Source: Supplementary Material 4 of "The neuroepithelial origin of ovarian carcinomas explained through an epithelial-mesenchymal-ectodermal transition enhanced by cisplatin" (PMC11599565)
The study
The authors grow human ovarian carcinoma cells (lines SKOV3 and OVCAR-3, and primary cells from patients' ascites), with or without the platinum drug cisplatin, and examine their shape, marker expression and relation to other cell types.

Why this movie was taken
The file has no descriptive caption, so its letter is unsure. From the file order and the sparse 2D culture, it is probably Videography C or D, which the text cites for cells the authors call "twin" cells, a cell type they find in their cultures; Videography A, on contacts between cells, is also possible. The cells are probably SKOV3, perhaps exposed to cisplatin, but no label confirms line or treatment. The image appears to be transmitted-light phase contrast, in one panel, with no evident fluorescent marker. No clock or scale bar is visible; frame interval, duration and scale are not given.

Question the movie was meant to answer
How do the cells' shapes, extensions and contacts with neighbouring cells behave over time, and what happens to cells that lie in pairs?

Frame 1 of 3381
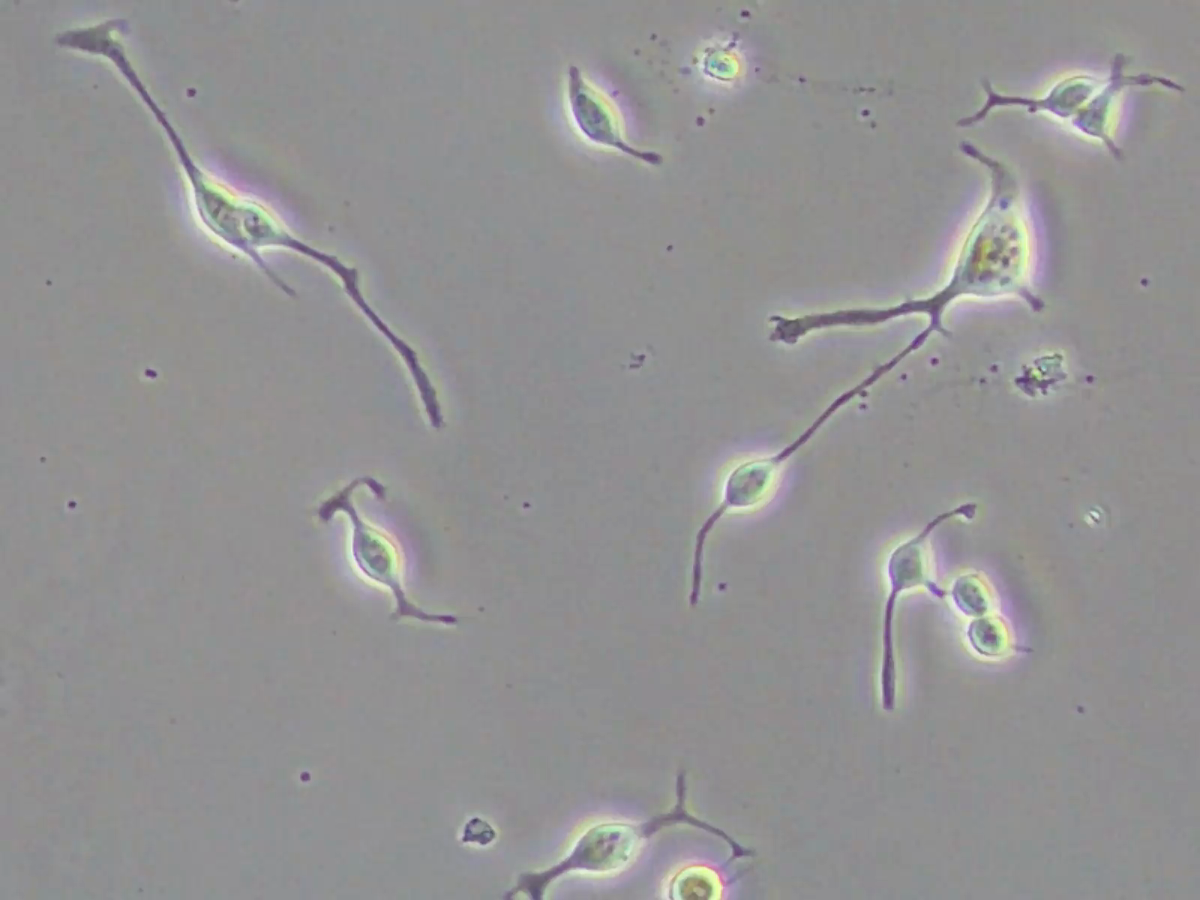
These are probably SKOV3 ovarian carcinoma cells, which in other cultures usually spread as epithelial-like or spindle-shaped cells. Such cells extend processes by actin assembly at the tips, with microtubules supporting the shafts, while adhesions and myosin contraction decide which arms hold and which retract. Here nearly every cell has drawn its cytoplasm into a compact, phase-bright body with thin arms several body lengths long, some ending in small fans or forks, so the cells are adherent and polarised but barely spread. That neuron-like form could reflect cisplatin stress, a mesenchymal-like state or simply low density; one frame cannot separate these.

The movie can test how stable the arms are and what paired cells do. A large, granular cell meets the long process of a slender neighbour, though whether they merely touch or are joined is unknown. Two rounded cells lie side by side near an arm-bearing cell and look like recent daughters, but could also have met by migration. Two bodies are also pressed together in the longest cell, which may be a pair or one binucleate cell, and in another branched pair. A bright, round cell by the lowest spindle cell may be mitotic, loosely attached or dying, and scattered remnants suggest some cells have already died.

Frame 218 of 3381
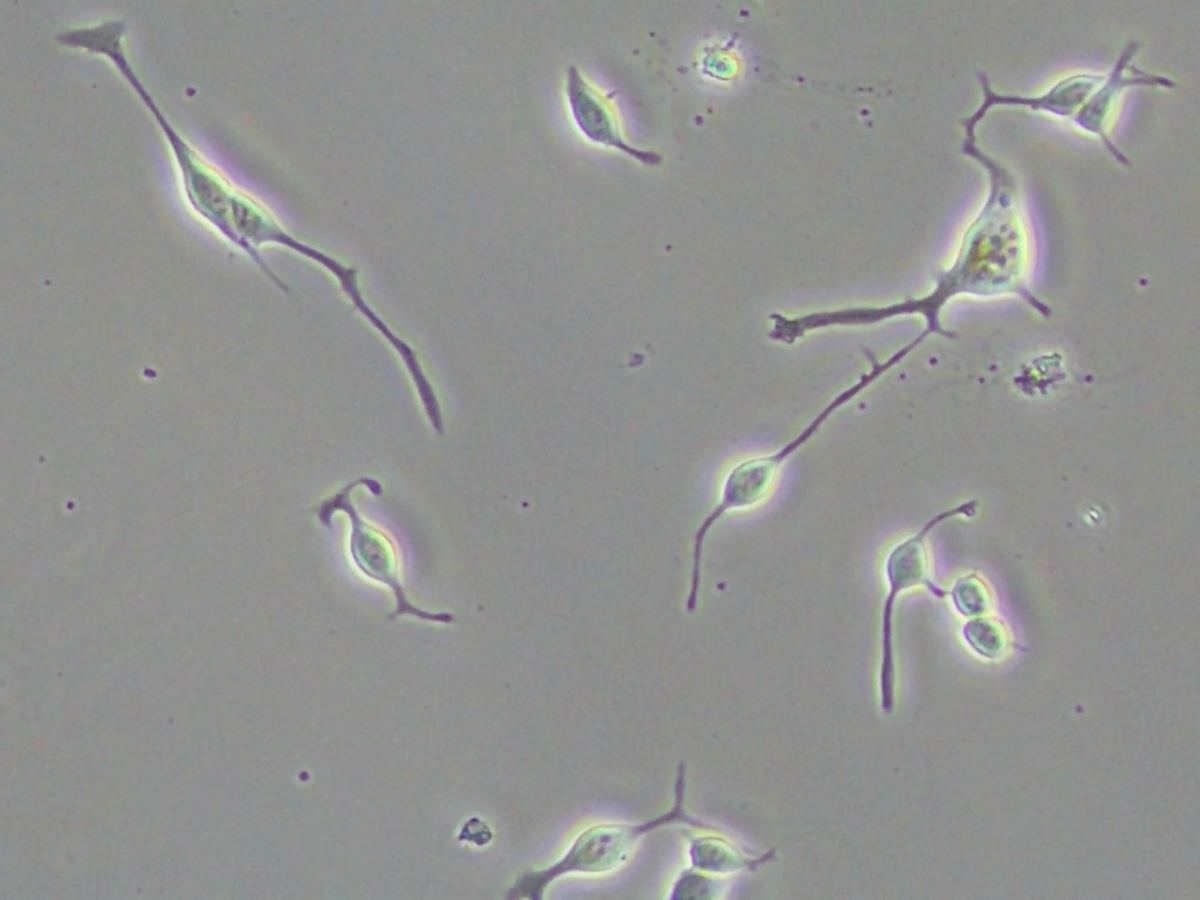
The round cell beside the lowest spindle cell has most likely divided, so my earlier alternatives of death or loose attachment are now unlikely. Early in the interval two bodies replace it, and the visible daughter then loses its bright, rounded form and puts out a pointed process while staying beside its sister and the spindle cell's arm. That fits mitotic exit, when cortical tension falls and adhesions rebuild; the image border hides part of the event. At least one cell here can therefore still cycle, and division can produce close pairs.

Midway, the large granular cell and the branched pair make contact, and both move to do it. The large cell's upper arm first throws out a short finger that reaches the pair's arm tip; the finger then draws back, and a thin strand comes to span the gap and thickens as the pair's arm bends down along it. Actin-driven probing probably found the neighbour, with adhesion then holding the two tips; cytoplasmic continuity is not shown.

The two bodies in the longest cell or pair flatten and lengthen together without separating. Most other long arms hold their positions, suggesting stable anchorage, and the two small rounded cells remain together.

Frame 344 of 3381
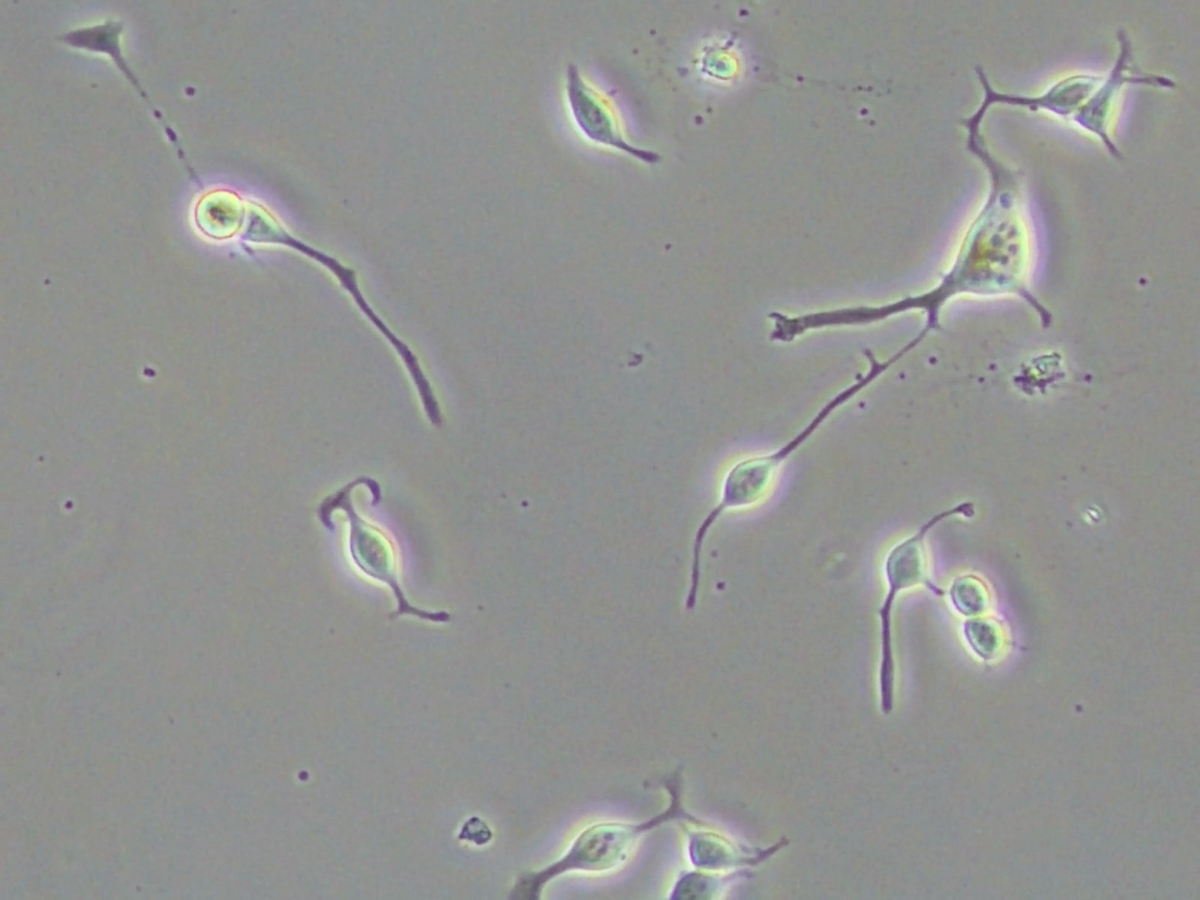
The upper member of the longest pair has rounded up, probably to enter mitosis, while its partner keeps its tapered body and long arm. Because only one body rounds, this is best read as two closely apposed cells, making my binucleate alternative unlikely. The change is quick, followed by a sustained bright, spherical phase. In other cells, mitotic entry loosens adhesions while actomyosin tension and osmotic pressure round the body. Early death could also round it, but no blebbing or fragmentation is visible; a cleavage furrow would settle the matter.

As the body rounds, its arm drains into a thin, beaded thread, perhaps as tension and cytoskeletal loss destabilise the membrane tube. The short spike beneath the pair fades to a faint thread at the same moment, so it probably belonged to the rounding cell too, leaving that cell with two tethers on opposite sides. The distal fan stays anchored and narrows, then broadens again, so it probably still remodels actin and could guide respreading.

The lower daughters remain adjacent while the visible one lengthens and branches its process, continuing to respread. The spindle cell beside them shortens its upright arm into a broader, forked tip. The large cell's contacts persist.

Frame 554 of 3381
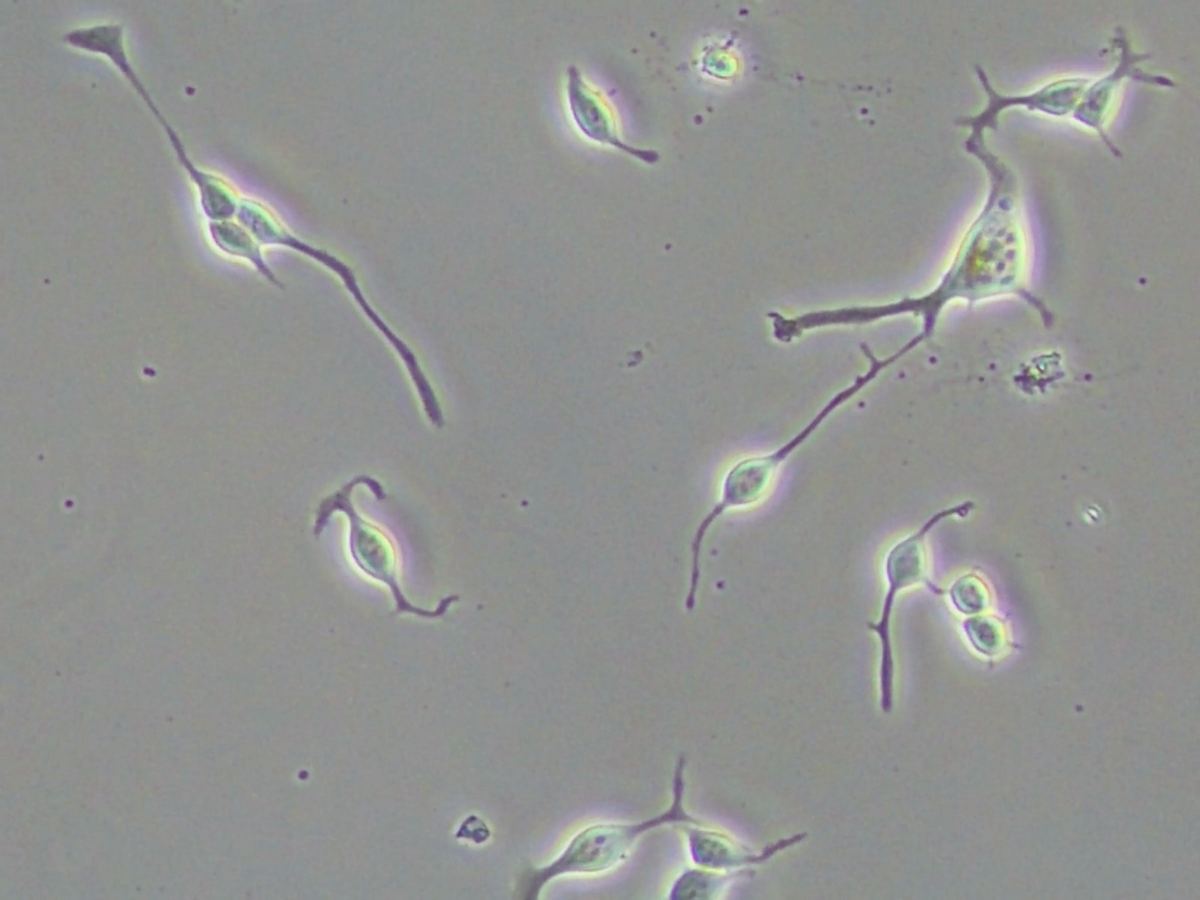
The rounded upper cell has completed division, confirming mitosis over early death and turning the longest pair into a cluster of three. It splits quickly into two bodies, which then flatten more slowly as cortical tension presumably falls and adhesions rebuild. The partner keeps its place and long arm throughout.

Each daughter takes over one of the two threads left by the mother. The upper one first pushes a tip toward the old beaded thread, draws back, then joins it; the thread becomes a continuous, thicker arm reaching the fan that stayed anchored through mitosis. The lower daughter swells into the base of the faint thread on the opposite side, which fills outward along the line of the earlier spike into a short, pointed process. The surviving tethers probably guided both regrowths, with cytoplasm and microtubules refilling them. In other cultured cells daughters likewise respread along retraction fibres into the mother's footprint, which acts as a memory of her shape [PMC7614879]. Here the mother's two-ended polarity is split between her daughters.

Elsewhere, the lowest spindle cell stretches its upright arm into a slender spike, while the small rounded pair barely changes, suggesting that close pairing alone does not trigger spreading or separation.

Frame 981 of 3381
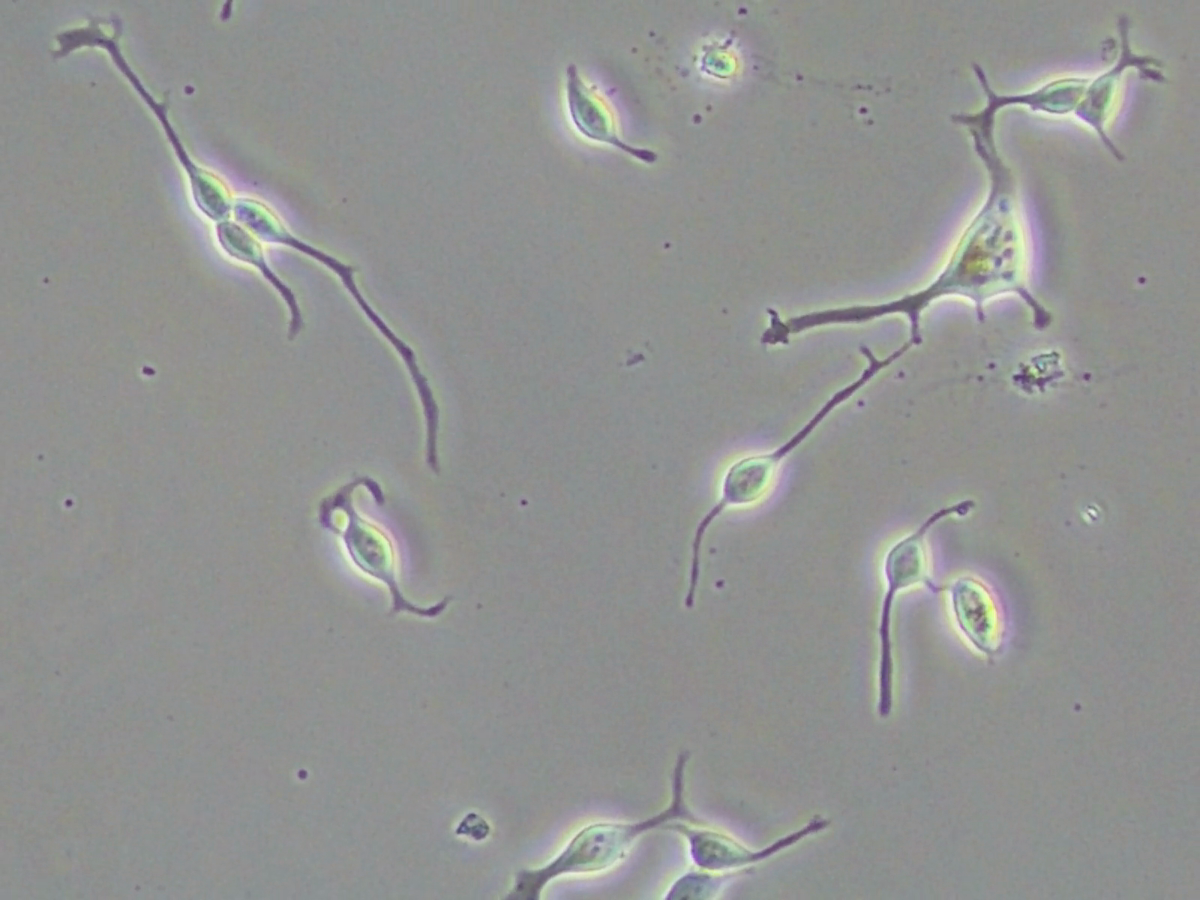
The small rounded pair has become one body, probably because two sisters that never fully separated have merged. The two lobes hold their notch for a time, then the notch disappears quickly, leaving a smooth, granular oval that keeps a single outline for the rest of the interval. If they were still joined by a cytoplasmic bridge, failed abscission would let the furrow regress, making a binucleate cell; in other cancer cells this is one route to polyploidy. Fusion of separate cells, or tight compaction hiding the boundary, would look similar, and nuclei cannot be counted here. My last note took this pair as stable; that was only a pause.

In the cluster of three, the lower daughter steadily lengthens and thickens its process, and the older partner extends its arm tip, while all three bodies stay distinct. The isolated cell with hooked arms bends its short side stub back onto its own body, closing the notch between them into a bright, round gap. The gap lasts to the end of the interval, so this looks like two parts of one cell sealing around medium rather than a fluid vacuole forming inside it.

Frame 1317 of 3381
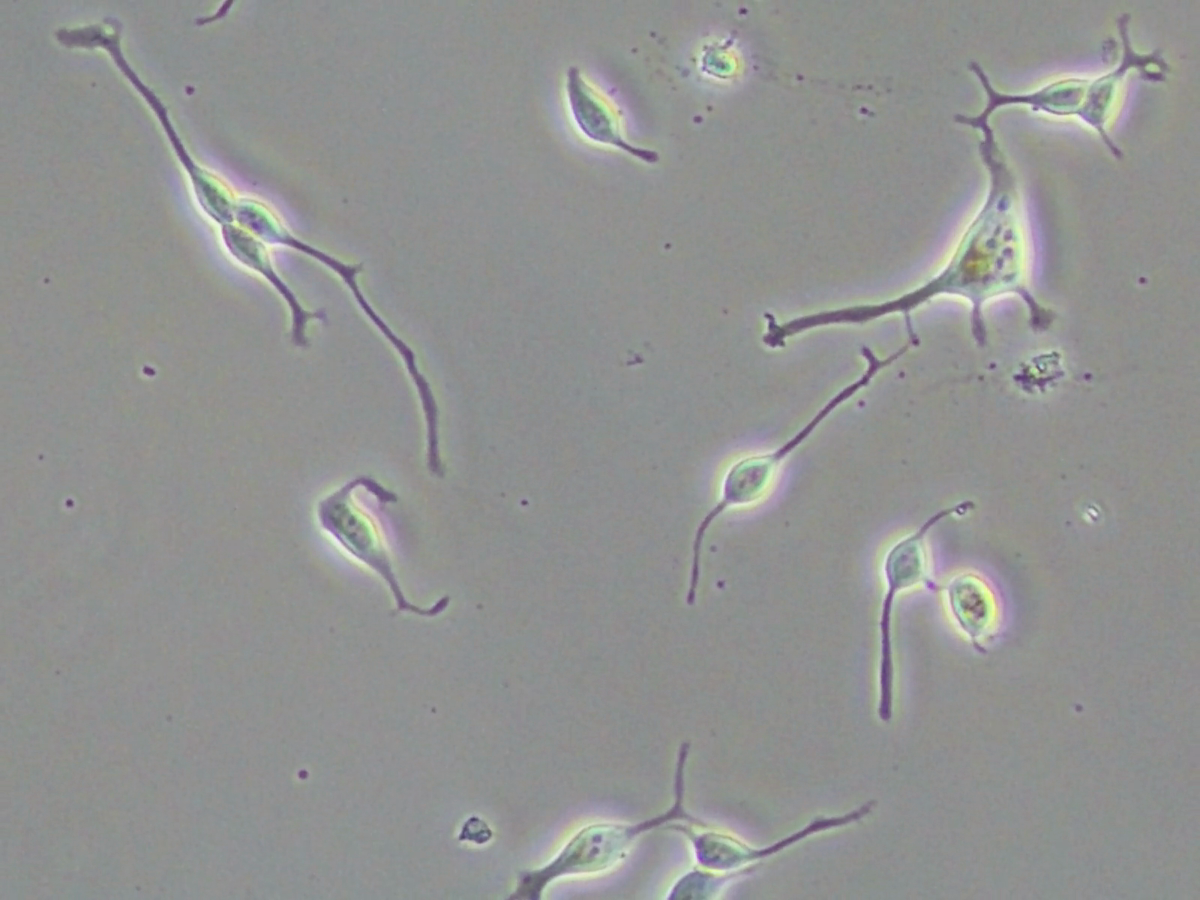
The isolated cell with hooked arms fills in the gap it had sealed between its side stub and body. The gap shrinks through most of the interval, then vanishes quickly, and the body afterwards fills that corner while the hook's tip broadens. Cytoplasm has probably flowed from both sides into the enclosed space, turning a thin stub into part of the cell's spread body.

In the cluster of three, the lower daughter's process stops simply lengthening and forks at its tip, probably as actin builds two competing protrusions. All three bodies stay pressed together. At the lower edge, the visible daughter keeps extending its outer arm beside its sister.

The large granular cell thins the ends of both contacting arms while growing a short basal spike. The contacts appear to hold, which suggests adhesion under tension.

The merged body remains single, but compacts and leaves a thin tail where its lower end lay, probably a retraction fibre. It shows no sign of respreading.

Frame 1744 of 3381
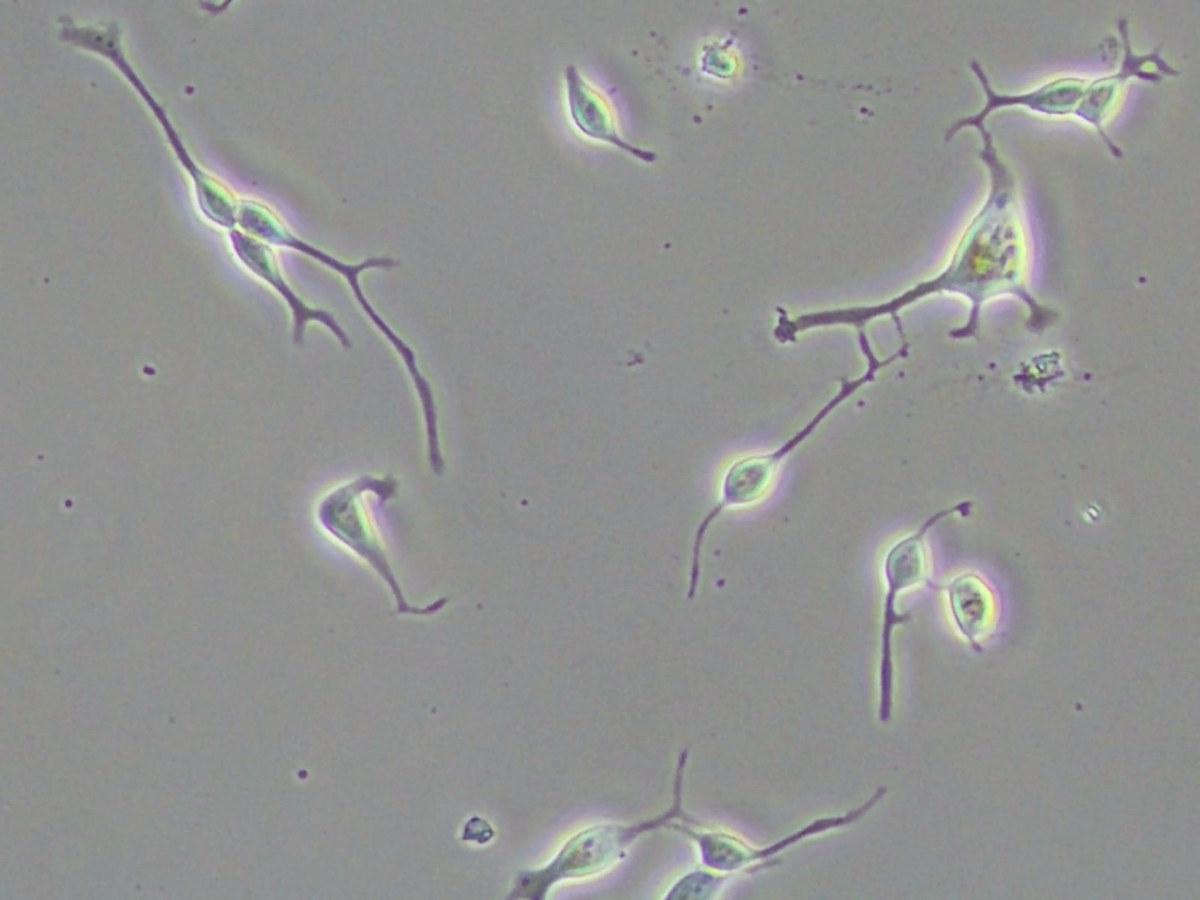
The slender cell has added a second bridge to the large granular cell. One prong of its forked arm already met the large cell's long process; late in this interval the other prong reaches the same process while the first link holds. Actin-driven growth probably made it, perhaps with the earlier adhesion holding the tip near its target. Whether the cells merely adhere or share cytoplasm remains unknown. The large cell also reshapes its basal spike into a bent, broader foot, probably a new anchorage.

In the cluster of three, the older partner steadily grows a side branch from the bend in its otherwise stable arm, and the lower daughter lengthens one prong of its fork without losing the other. The cell beside the merged body also puts out a small, lasting side spur. Shafts can therefore start new protrusions while their bodies stay put.

The merged body stays single and unspread. The cluster's three bodies remain pressed together, with no new division visible.

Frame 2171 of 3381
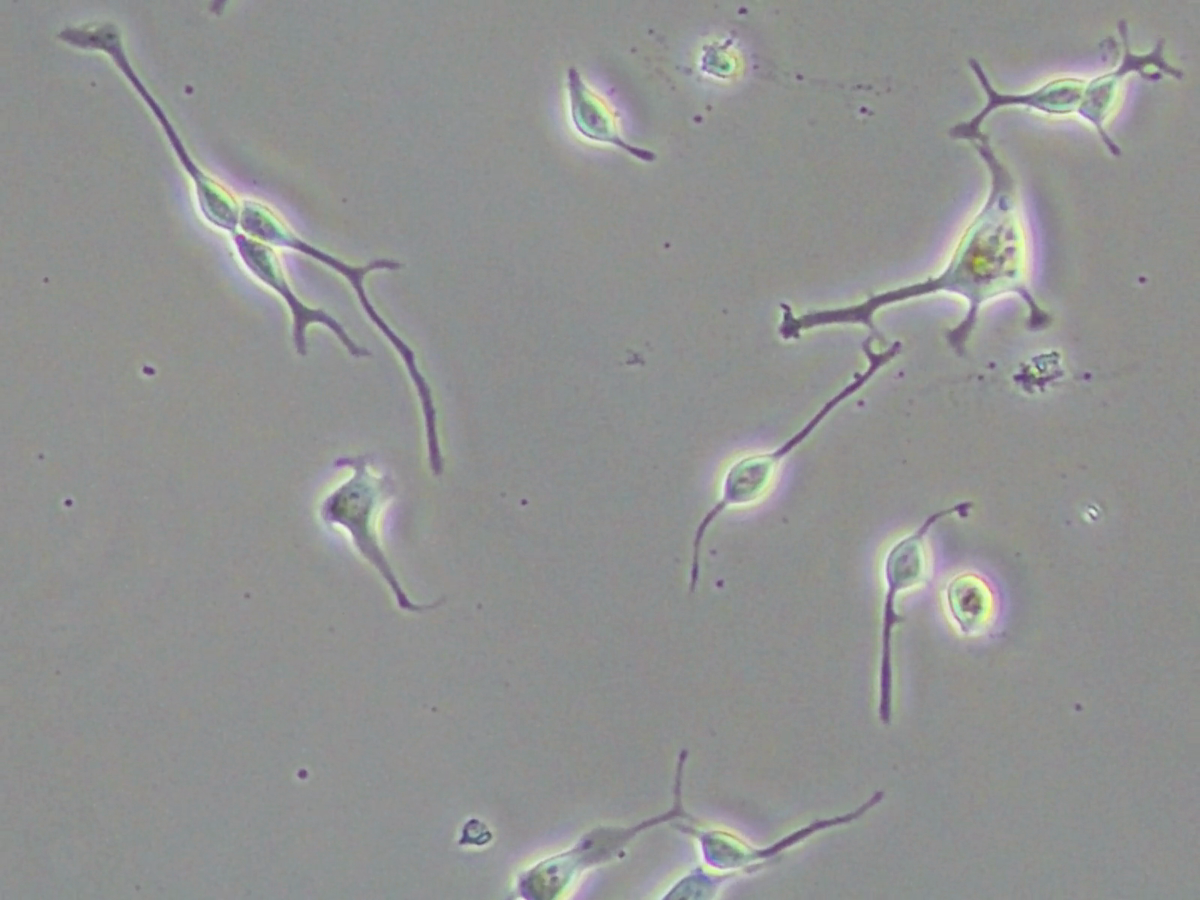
The isolated hooked cell is changing its polarity. It first spreads cytoplasm across the angle between its arms, so the bent upper arm merges into a broad, flat edge. Later a new stub emerges from that edge and quickly splits into a T-shaped tip with a side spur, while the opposite foot drains to a faint thread. Actin assembly has probably shifted to the new front as adhesion weakens at the rear, though the body has barely moved.

The slender cell exchanges its links to the large cell. The older strand comes off the beaded prong and is drawn back into the large cell's process, while the newer bridge holds and pulls that process into a small peak. Late in the interval this bridge thins, and a pale strand runs from the peak to the beaded prong instead. Links can therefore fail and re-form within one pair of cells, which fits adhesion under tension better than fusion. The large cell's contact with the branched pair also opens briefly into two strands around a gap.

The lowest spindle cell shifts its granular body away from the daughters, most clearly at the end, leaving a flat, thin sheet behind.

The merged body withdraws its tail and its thread to the neighbour and rounds further; mitotic entry, detachment and early death all remain possible. The cluster of three stays together.

